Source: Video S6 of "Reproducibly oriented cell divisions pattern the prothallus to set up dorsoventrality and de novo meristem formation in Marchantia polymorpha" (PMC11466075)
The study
The authors follow the liverwort Marchantia polymorpha from single-celled spore to young plant, using live confocal imaging, 3D reconstruction and mutants, to learn how the flat early body (prothallus) and its first meristem arise.

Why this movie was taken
It follows living sporelings between days 8 and 9 after plating, at the stage when they carry a fan-shaped flat structure the authors call the flabellum. The plants are not mutant; they carry two reporters, mScarlet-NLS (nuclei) and mScarlet-AtLTI6 (plasma membrane, showing cell outlines). Both use the same red fluorophore and appear here in one grey channel. Sporelings grew on cellophane over agar, lit by white LEDs for 45 min of each hour, with z-stacks taken in the dark breaks. One panel; 1 h between frames, about 20 h in total; no clock printed. Scale bar 50 µm. Several sporelings may be in view; no structure is labelled. Whether frames are projections or single planes is not stated.

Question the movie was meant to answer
Where do cells divide in the flabellum over this period, and how do its cells and outline change?

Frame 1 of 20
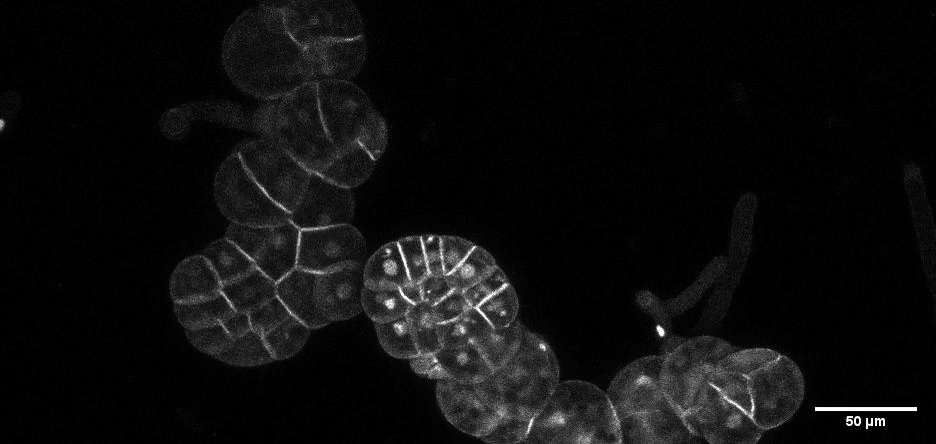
These are young Marchantia sporelings, each built from one spore by cell division and expansion. Plant cells are fixed to their neighbours by shared walls, so body shape depends on where cells divide, how each new wall is oriented and how much each cell then expands. In liverworts, a sporeling first makes a few large cells and anchoring rhizoids, then a flat plate. Later, an apical notch with a stem cell takes over growth. The movie asks where divisions fall in that plate, the flabellum, before or as such a centre forms. mScarlet-NLS marks nuclei, and mScarlet-AtLTI6 marks plasma membranes, brightest where two cells abut.

Division and expansion already differ along the body. Large, rounded cells form a chain, while the central sporeling ends in a fan of much smaller cells. Along its free edge, narrow cells stand side by side, separated by walls that meet the margin roughly at right angles; such anticlinal divisions add cells along the rim and would widen the fan. The narrowest probably divided most recently. Its stronger signal may reflect denser cytoplasm or higher reporter expression. The left-hand sporeling carries a plate of fewer, larger cells, and slender tubes nearby are probably rhizoids. No mitotic figure is clear yet.

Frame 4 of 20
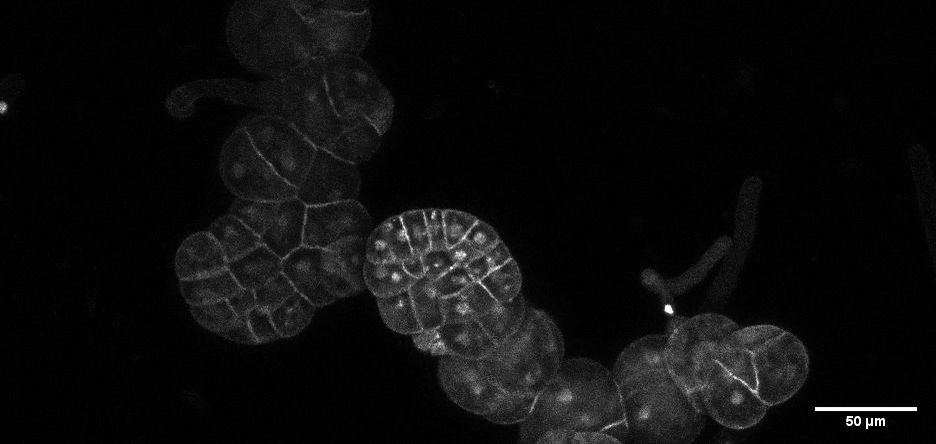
Two large cells on the fan's rim, one on each shoulder, go through mitosis almost together. Each still has a single large nucleus an hour in. At the next time point the nuclear signal is gone and the cell is diffusely filled, as expected when the nuclear envelope breaks down and mScarlet-NLS escapes into the cytoplasm. By now each cell holds two smaller nuclei, so envelopes have re-formed and re-imported the reporter within about an hour.

The daughter nuclei in the left shoulder lie roughly along the rim, predicting an anticlinal wall that would widen the fan. Those in the right shoulder lie one behind the other from margin inward, predicting a wall parallel to the edge that would add an inner cell. Neither new wall is clear yet. The narrow cells between the shoulders keep their walls and do not visibly divide, perhaps because they must grow first. The fan's outline barely changes, so for now division mainly subdivides existing volume.

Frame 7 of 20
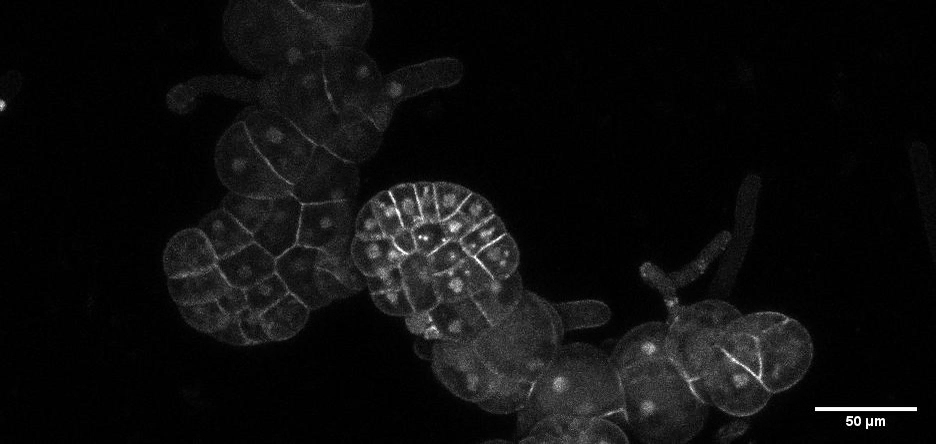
The sporelings now run two growth programmes in different places. The fan keeps subdividing: a large cell low on its left flank, with one nucleus at first, blurs and then shows two nuclei with a new membrane between them within about two hours. That wall meets the margin roughly at right angles, so it adds a rim cell. In the left shoulder, a faint membrane now runs inward from the margin between the two daughter nuclei, so the predicted anticlinal wall has formed. In the right shoulder I still cannot trace one. The central narrow cells again do not visibly divide. The fan gains roughly 5 µm in width and length, so expansion now accompanies division.

Away from the fan, large cells make rhizoids. One on the left sporeling goes from a bulge to a tube about 35 µm long, its nucleus near the base; another emerges from a basal cell of the central sporeling and reaches about 25 µm in roughly two hours. Such narrow outgrowth fits tip growth, in which secretion adds wall at one pole, anchoring the plant and probably aiding uptake.

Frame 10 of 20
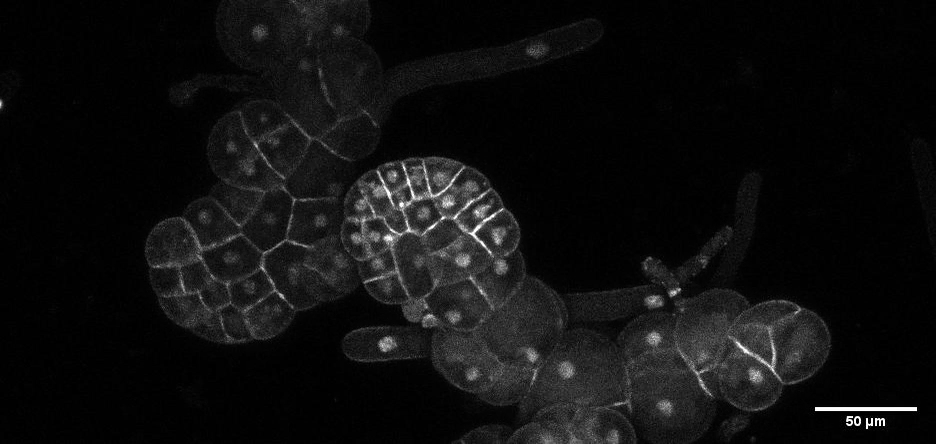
The rhizoids are now in fast tip growth. The long one on the left sporeling adds about 70 µm in three hours, and its nucleus travels out along the tube, staying roughly 30 µm behind the tip. Tip-growing plant cells generally move their nuclei along the cytoskeleton, which probably happens here too. Both rhizoids from the central sporeling's base now hold a bright nucleus, so each nucleus enters the tube soon after outgrowth starts.

The fan keeps dividing at its rim. A left-flank cell replaces one large nucleus with two, set from margin inward with a membrane between them, so this wall runs parallel to the edge and adds an inner cell. One narrow central rim cell does the same: its nucleus vanishes and the cell fills diffusely, and an hour later a new membrane parallel to the margin separates a clear outer nucleus from a fainter inner one. The narrow cells can therefore divide before they widen, so being narrow does not keep them out of the cycle.

In the left sporeling, two large sister cells divide almost together: both nuclei vanish, then four appear, with one new wall clear. A rim cell there also gains a wall parallel to its edge. Division is therefore not confined to the fan.

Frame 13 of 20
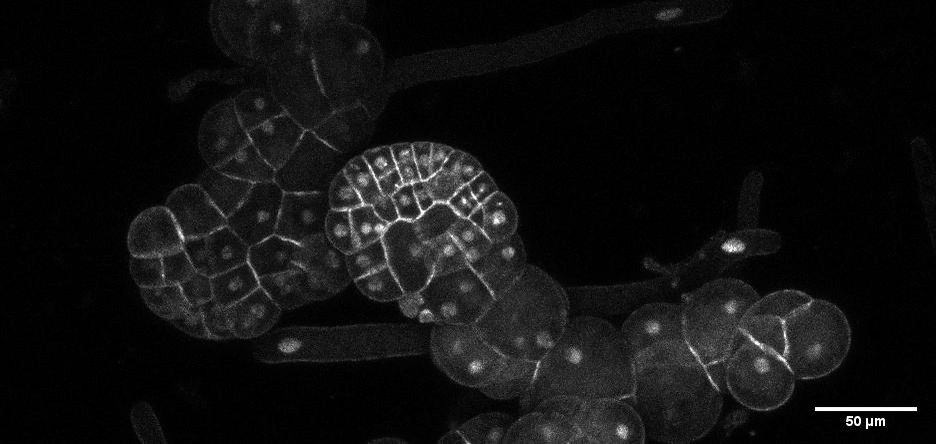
The fan's tip has become a busy division zone, with several cells in mitosis within the same hour. A broad rim cell near the apex loses its nuclear signal and fills diffusely, then shows two nuclei flanking an anticlinal wall. The cell directly beneath loses its nucleus at the same time and splits with a wall roughly perpendicular to the rim, so the inner tissue widens too. The narrow rim cell beside them also goes diffuse then, and afterwards holds two nuclei, one behind the other from margin inward. On the right shoulder, a membrane parallel to the margin now separates outer and inner nuclei. Its neighbour on the right flank loses and regains a nucleus while a membrane appears on its inner side, probably another division, though no second nucleus is clear. An inner cell near the right shoulder has just gone diffuse, probably entering mitosis. The centre of the fan is therefore as active as its flanks.

Farther back, another inner cell divides, but the large central cell stays undivided, perhaps because it is expanding by vacuole growth. The fan gains about 7 µm in width. An inner cell of the left sporeling divides in the same hours.

The left-pointing rhizoid from the central sporeling extends steadily at about 15 µm per hour, its nucleus following.

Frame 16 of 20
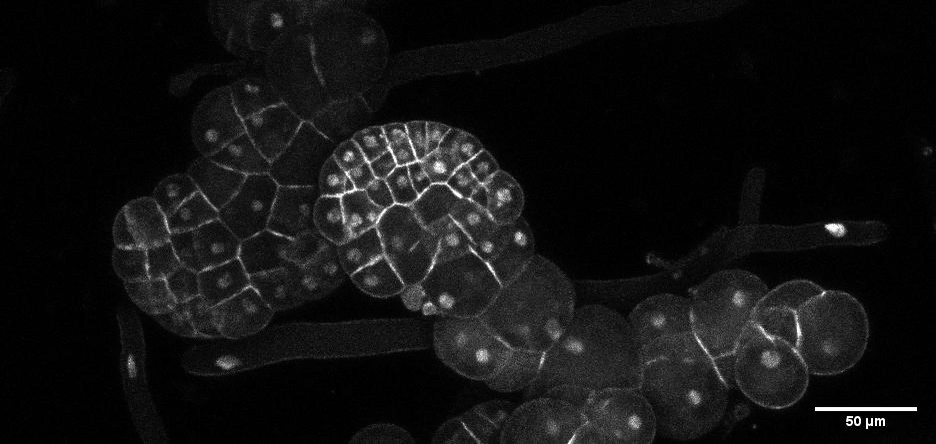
Division in the fan continues at its rim while the fan widens by 7 to 8 µm, about the same pace as before. A left-flank rim cell loses its nuclear signal, and an hour later two nuclei lie one behind the other from margin inward. This predicts a wall parallel to the edge that would add an inner cell. The inner cell that was diffuse near the right shoulder regains a bright nucleus, which supports mitosis, though I cannot place its sister or new wall.

The large central cell now contains a short membrane streak, about 7 µm long with free ends, beside its nucleus. It could be a young cell plate, built outward by vesicle fusion, or an oblique wall coming partly into view as the tissue expands. The cell kept one distinct nucleus at every hourly time point and never filled diffusely, and no second nucleus is clear, so I cannot say that the fan's core is dividing.

In the left sporeling, a wall now separates two nuclei in another rim cell, and the outermost rim cell also gains a wall. Rhizoids keep extending by tip growth: the central sporeling's two advance at about 12 and 18 µm per hour, their nuclei following. So anchorage, division and expansion proceed in parallel, and no notch is visible.

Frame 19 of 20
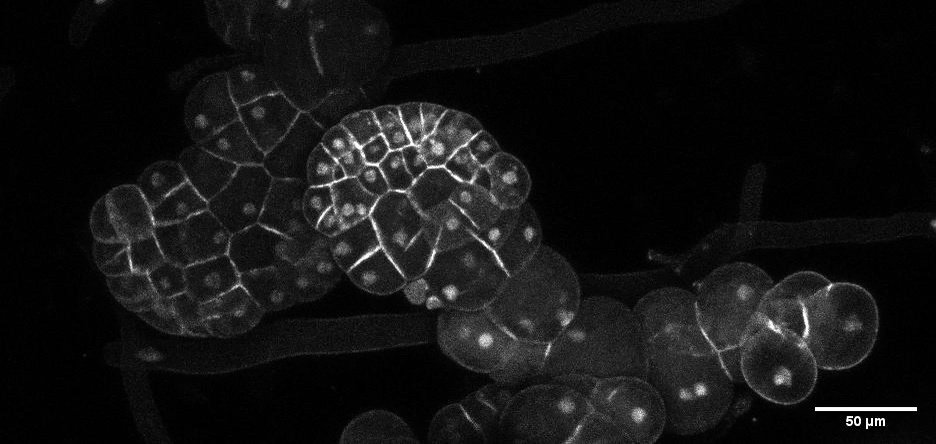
The fan now enlarges while it keeps dividing, gaining about 8 µm in both width and length in three hours. Turgor-driven wall expansion probably supplies this growth, while new walls partition it. A left-flank rim cell, still undivided at first, now has two nuclei either side of a bright new membrane that meets the margin, so this anticlinal division adds a rim cell. To one side of the apex, another rim cell has just lost its distinct nucleus and filled diffusely, probably entering mitosis.

The streak in the large central cell roughly doubles in length, to about 15 µm, in the first hour or two and then stops, its inner end still free. In tobacco BY-2 cells, a cell plate forms and divides the cell within about 12 minutes of chromosome separation (PMC2490694), so a plate stalled for hours would be unusual. An oblique wall only partly in view is now the likelier reading.

A large cell in the right-hand chain shows two nuclei close together where one was clear before. This suggests division outside the fan, but no diffuse stage was caught and no wall separates them, so one could belong to an overlapping cell. The central sporeling's rhizoids extend onward; the left-pointing one advances about 13 µm per hour, its nucleus keeping pace. The fan's margin remains convex, without a notch.

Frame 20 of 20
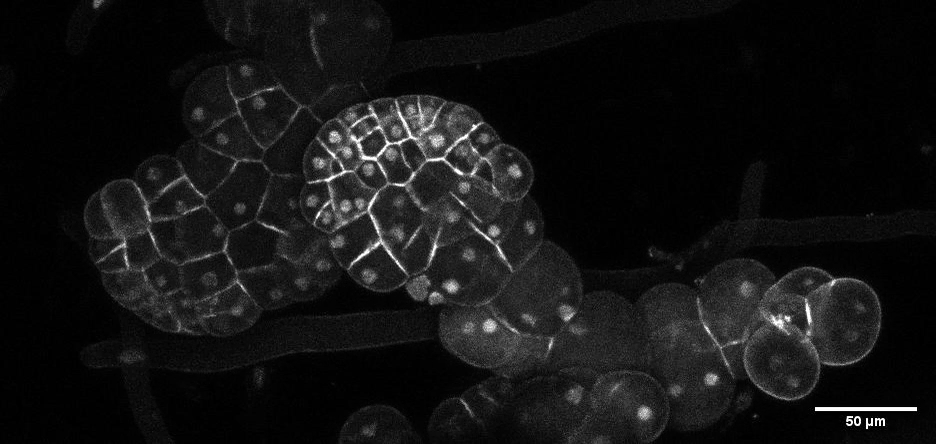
The fan ends the movie still dividing at its rim, with no single growth centre yet visible. The rim cell beside the apex that had gone diffuse now contains a bright membrane roughly parallel to the margin, with a nucleus on each side. It therefore completed mitosis and formed a new wall within about an hour, adding an inner cell. At the apex itself, a narrow rim cell shows a short new membrane across it, just behind a sharpened outer nucleus, probably a second division parallel to the edge. Farther round the rim, two faint nuclei have blurred, perhaps entering mitosis or shifting in depth.

The large central cell now shows a second, faint nucleus, but both nuclei lie on the same side of the unchanged streak, so the streak is not a wall between them and the cell's division stays unproven. In the right-hand chain, the paired nuclei have moved to nearly 20 µm apart, which supports division there. Both rounded cells at the chain's end replace one nucleus with two fainter ones in this same hour, so two more divisions are probably under way, although no wall is visible yet.

The left-pointing rhizoid advances about 11 µm, its nucleus following. The fan gains a few micrometres and remains convex, so any future notch is not yet visible in its outline.

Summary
The fan of the central sporeling grows by partitioning small cells near its edge while its tissue expands. In the first 3 h, two shoulder cells divided. By 6 h a flank cell had completed an anticlinal division, by 9 h a narrow cell at the central rim had divided parallel to the margin, and at about 10 h several rim and inner cells near the tip were in mitosis at once. The reporter typically left the nucleus, filled the cell, then returned in two nuclei within one or two hours. Anticlinal walls added rim cells, and walls parallel to the margin added inner cells.

The fan widened from roughly 77 to 114 µm over 19 h, hardly at all in the first 3 h and then at about 1.5 to 4 µm per hour, fastest towards the end. Turgor-driven wall expansion probably supplied this growth. Cells farther back stayed larger; some of them divided too, as did cells of the left sporeling and, probably, the right-hand chain. Meanwhile, large cells outside the fan produced rhizoids. The first tubes were out by 6 h and extended at roughly 11–24 µm per hour, their nuclei following. The fan's overall margin stayed convex, although single flank cells bulged outward.

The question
The movie answers this partly. Most divisions I could follow in the fan lay on its rim or just behind it: both shoulders (frames 1–4), left flank (frames 4–10 and 13–19), central rim (frames 8–10), apex, neighbouring rim and the cell beneath (frames 10–13), and beside the apex (frames 19–20). Division was not confined to one point, and some inner cells divided; the large central cell was not shown to divide. Rim cells used both wall orientations, so the fan gained edge cells and interior cells. It enlarged about 1.5-fold in width without a notch. By contrast, an older sporeling filmed in the same study (days 10–13) already has its smallest cells gathered on one side and later shows an indentation there. Hourly sampling, one viewing angle and overlapping depths hide some divisions, so I cannot give rates or exclude a subtle division focus. Cell-by-cell 3D tracking would settle that.

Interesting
1. Cells sometimes divide almost together: cells on opposite shoulders (frames 2–4), left-sporeling sisters (frames 8–10), at least three cells near the fan's tip with no nucleus in the same frame (frame 11), and the two end cells of the right-hand chain (frames 19–20). Shared birth time, signalling or the light cycle could align them; chance is possible. Confidence in the coincidences is moderate, in any cause low. Compare division timing between sisters and non-sisters, under altered light cycles.

2. Division size seems to depend on position. Fan cells divide when small, even narrow rim cells, while much larger chain cells often do not. This could reflect local cell-cycle control, perhaps by auxin, which controls meristem maintenance across plant groups (PMC13320805), or differences in vacuole content. Confidence in the pattern is moderate; the cause is a guess. Measure cell volume at division in 3D, with cell-cycle and auxin reporters, then perturb auxin.

3. Rhizoid nuclei keep roughly 18–33 µm behind the advancing tip (frames 10–20), suggesting active positioning. Confidence in the following is high, but the mechanism is unknown. Image faster while disrupting actin or microtubules, and test whether displacing the nucleus slows growth.

